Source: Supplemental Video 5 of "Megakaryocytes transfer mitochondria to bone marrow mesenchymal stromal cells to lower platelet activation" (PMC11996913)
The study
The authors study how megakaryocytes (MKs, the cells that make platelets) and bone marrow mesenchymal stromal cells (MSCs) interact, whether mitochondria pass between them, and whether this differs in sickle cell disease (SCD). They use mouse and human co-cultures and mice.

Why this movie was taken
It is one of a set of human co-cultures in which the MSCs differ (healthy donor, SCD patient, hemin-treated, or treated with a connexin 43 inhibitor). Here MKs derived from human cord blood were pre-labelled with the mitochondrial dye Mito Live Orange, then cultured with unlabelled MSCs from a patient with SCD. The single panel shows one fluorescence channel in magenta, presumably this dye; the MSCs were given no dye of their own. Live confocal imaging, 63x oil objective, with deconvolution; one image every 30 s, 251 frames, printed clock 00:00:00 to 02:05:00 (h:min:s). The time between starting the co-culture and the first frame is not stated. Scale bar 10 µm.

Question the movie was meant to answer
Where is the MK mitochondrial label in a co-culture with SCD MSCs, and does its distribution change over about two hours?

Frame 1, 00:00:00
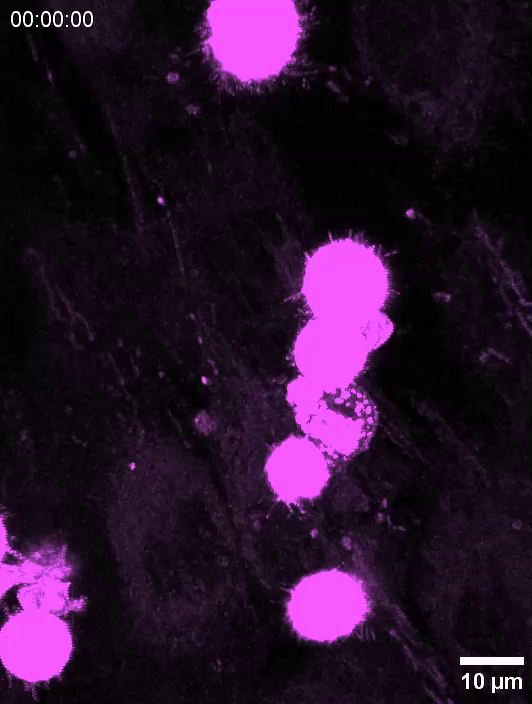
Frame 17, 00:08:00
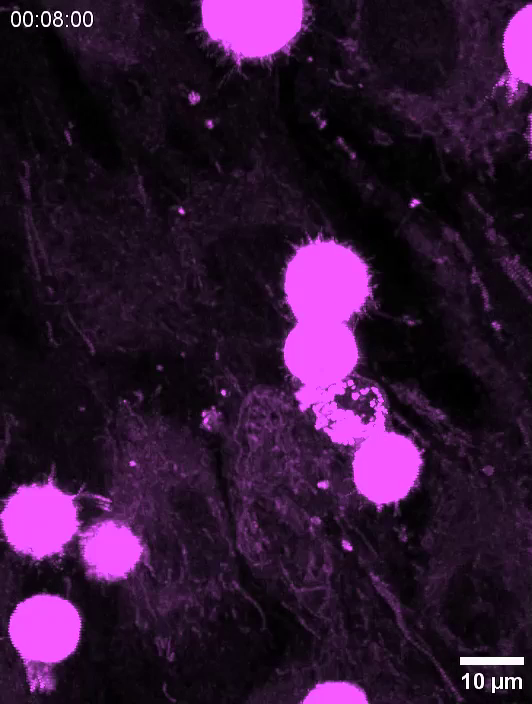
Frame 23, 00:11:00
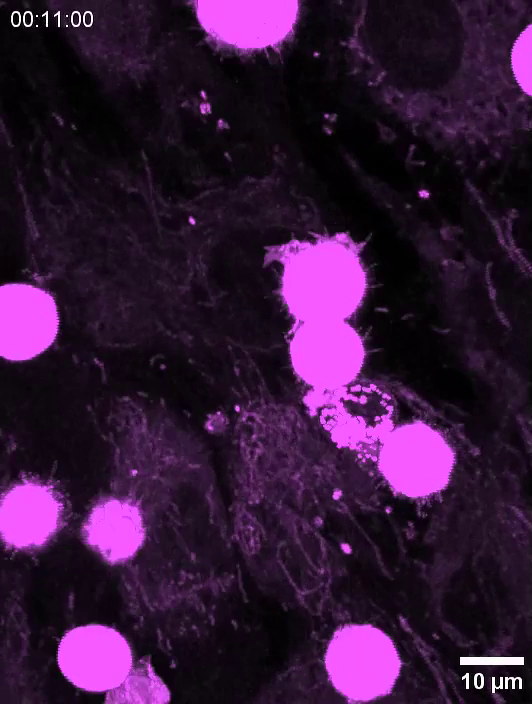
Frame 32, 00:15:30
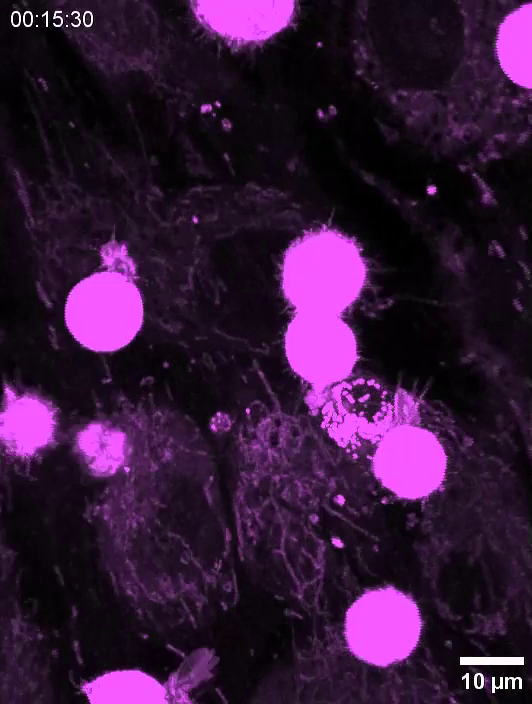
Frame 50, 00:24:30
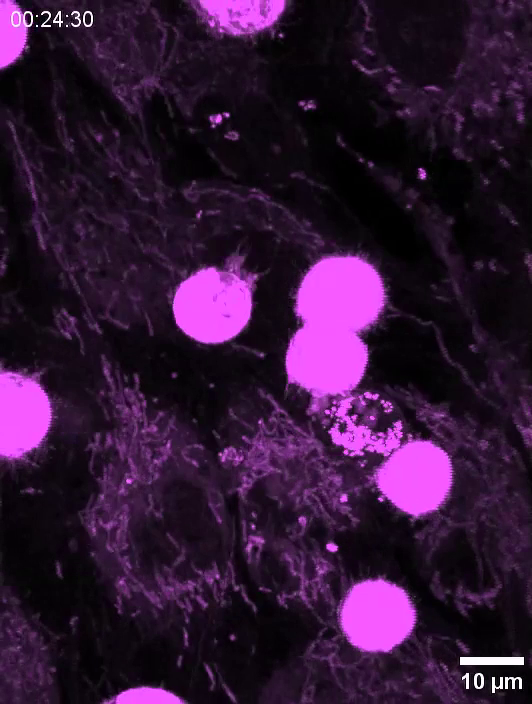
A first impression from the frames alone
A platelet-sized labelled particle appears to move into the MSC perinuclear region and uncurl. In the frames, a compact round body about 3 µm across, with brighter puncta inside, is present from the start, when MSC networks are barely visible. It holds position until about 17 min, then shifts roughly 10 µm toward the lower MSC nucleus by about 35 min. From about 25-28 min it looks like a curl or horseshoe, which stays at the nucleus to at least 45 min. A rounded cluster near there later in the movie may be the same object. The notes describe no resolved organelle entering an MSC and do not follow this body. Inference: it could be a megakaryocyte fragment, platelet-like particle or large vesicle carrying labelled mitochondria, taken up before filming and carried inward. The MSC's own reshaping, or a lysosome or curled resident mitochondrion that took up dye, could give the same picture. Continuity between the sampled frames needs checking.

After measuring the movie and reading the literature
Labelled fragment travels to a stromal cell's nucleus
In one movie, one dye-bright body 3.4 micrometres wide, probably a platelet-like piece of a megakaryocyte, slid about 11 micrometres in 16 minutes to the edge of a stromal cell's nucleus and stayed there for over an hour without visibly merging with that cell's mitochondria; whether it was inside the cell could not be tested.

First, the limits: this is one body in one movie, shown in a single channel with no depth or cell-identity marker. Whether it entered the stromal cell, and where it came from, cannot be tested here.

The reader's object is real and is a single object. A speckled disc 3.4 µm wide lies from the first frame in a dark strip between two stromal networks, four times brighter than its surroundings while stromal mitochondria are barely visible. Tracking finds no break, and every frame from 30 to 70 was viewed without a swap.

It drifts under 3 µm for 17 min, then travels 10.9 µm in 16 min to the margin of the right-hand cell's nucleus and stops. Stromal mitochondria do not share this: one side moved 2.3 µm the same way, the other 0.8 µm the opposite way. Afterwards it stays at the nucleus, following the network only partly.

'Uncurls' is too strong. The disc resolves into beads and a horseshoe, gathers again, and at frames 164-184 is a hazy round body with swollen spheres. It never visibly joins the network, and is followed with moderate confidence to frame 230.

The best reading is a dye-loaded, platelet-like or apoptotic fragment moved inward by the stromal cell. Several measurements temper this. The right-hand network slid 3.2 µm over the gap during the burst, which suits a particle being overrun or carried on the surface. The body's early drift matched that network, so it may have been attached, or even taken up, before filming. It also brightened in the first 15-20 min, so some of its dye may have arrived late. I put being inside at about even odds.

The paper does not describe the body in the passages and figures opened. Its human video analysis pools 'mitochondria acquired by MSCs', and it favours connexin 43 and perhaps nanotubes. Platelet mitochondria entering stromal cells is known, and dye signal can pass without organelles. What remains new is a live track of one intact body.

It was not seen in 2 of 2 other independent human recordings, partly searched; in one, a small body faded without moving inward. Videos 6 (hemin) and 7 (Gap19) appear to overlap in one field, so they are not separate controls. The deciding test is the original z-stack, then megakaryocyte-membrane, stromal-membrane and lysosome markers.

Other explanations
1. Carried on the MSC surface, or overrun by the spreading MSC. For: 0.68 µm/min is plausible for cortical flow (established knowledge); the right network slid 3.2 µm over the gap during the burst; no engulfment is seen. Against: long stay at the nucleus. About 40% for location, nearly equal to uptake.
2. A curled knot of the MSC's own mitochondria that took up dye. For: MSC-like brightness and thread width by frames 84-111, other rings nearby, early brightening. Against: four times its surroundings at frame 1 while MSC mitochondria are nearly dark; haze. About 12%.
3. Pre-existing MSC lysosome or autophagosome filled with dye. For: perinuclear destination, and early co-drift with the right network. Against: many thread-like elements. About 8%.
4. Two objects. Against: unbroken tracking, full-rate viewing of frames 30-70. Under 3% to frame 125; about 15% for 190-230.
5. Passive drag by MSC reshaping. Against: neighbours moved about 2.3 µm down at most, or up. For: nuclear rearrangement at the same time, motion of the nucleus itself not reliably measured. About 12%.
6. Display or bleaching. MKs are clipped until about frame 55; affects brightness, not position. Under 2%.
(Rivals 1 and 5 concern how it moved, 2 and 3 what it is; they are not exclusive sums.)

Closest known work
Nearest opened: PMC9902133 (passages): isolated platelet mitochondria were seen in bone MSCs at 4 and 8 h; it also summarises Levoux et al. 2021 (platelets release mitochondria into MSCs; original not read). Same kind of recipient and platelet-lineage source; differs in fixed time points and free mitochondria. What is left as new: a live track of one intact multi-organelle body reaching one MSC's nuclear margin, uptake unproven. PMC11996913 (source, passages and figures opened): same culture and label; no fragment followed. PMC10917768 (passages opened): MitoTracker Red signal passes from labelled red blood cells to recipient cells; the authors excluded residual dye in their washes. So dye signal alone does not prove organelle transfer. Seen only in search lists: PMC13030966 (MitoTracker reaches neurons independently of mitochondria), PMC6796833 (title: engulfment of dying cells by nonprofessional phagocytes), PMC12209926 (title: no donor mitochondria in MSCs after human transplantation).

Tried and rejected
Two-object explanation: rejected by full-rate viewing and tracking. Passive drag: tested with optical flow and an inside-body positive control; disfavoured, not closed. Nuclear motion by darkest-point tracking: correlations 0.72 (y) and 0.59 (x), but the point jumps by several µm, so not relied on. Brightness as a test of preloading: mixed, because the body brightened early and projection, deconvolution and MK clipping intervene. Sibling search in Video 5 gave other puncta and cell edges; none was followed. My earlier view that uptake must have come during filming is withdrawn: the dark strip may be MSC cytoplasm without visible mitochondria. Z-position: not testable here.

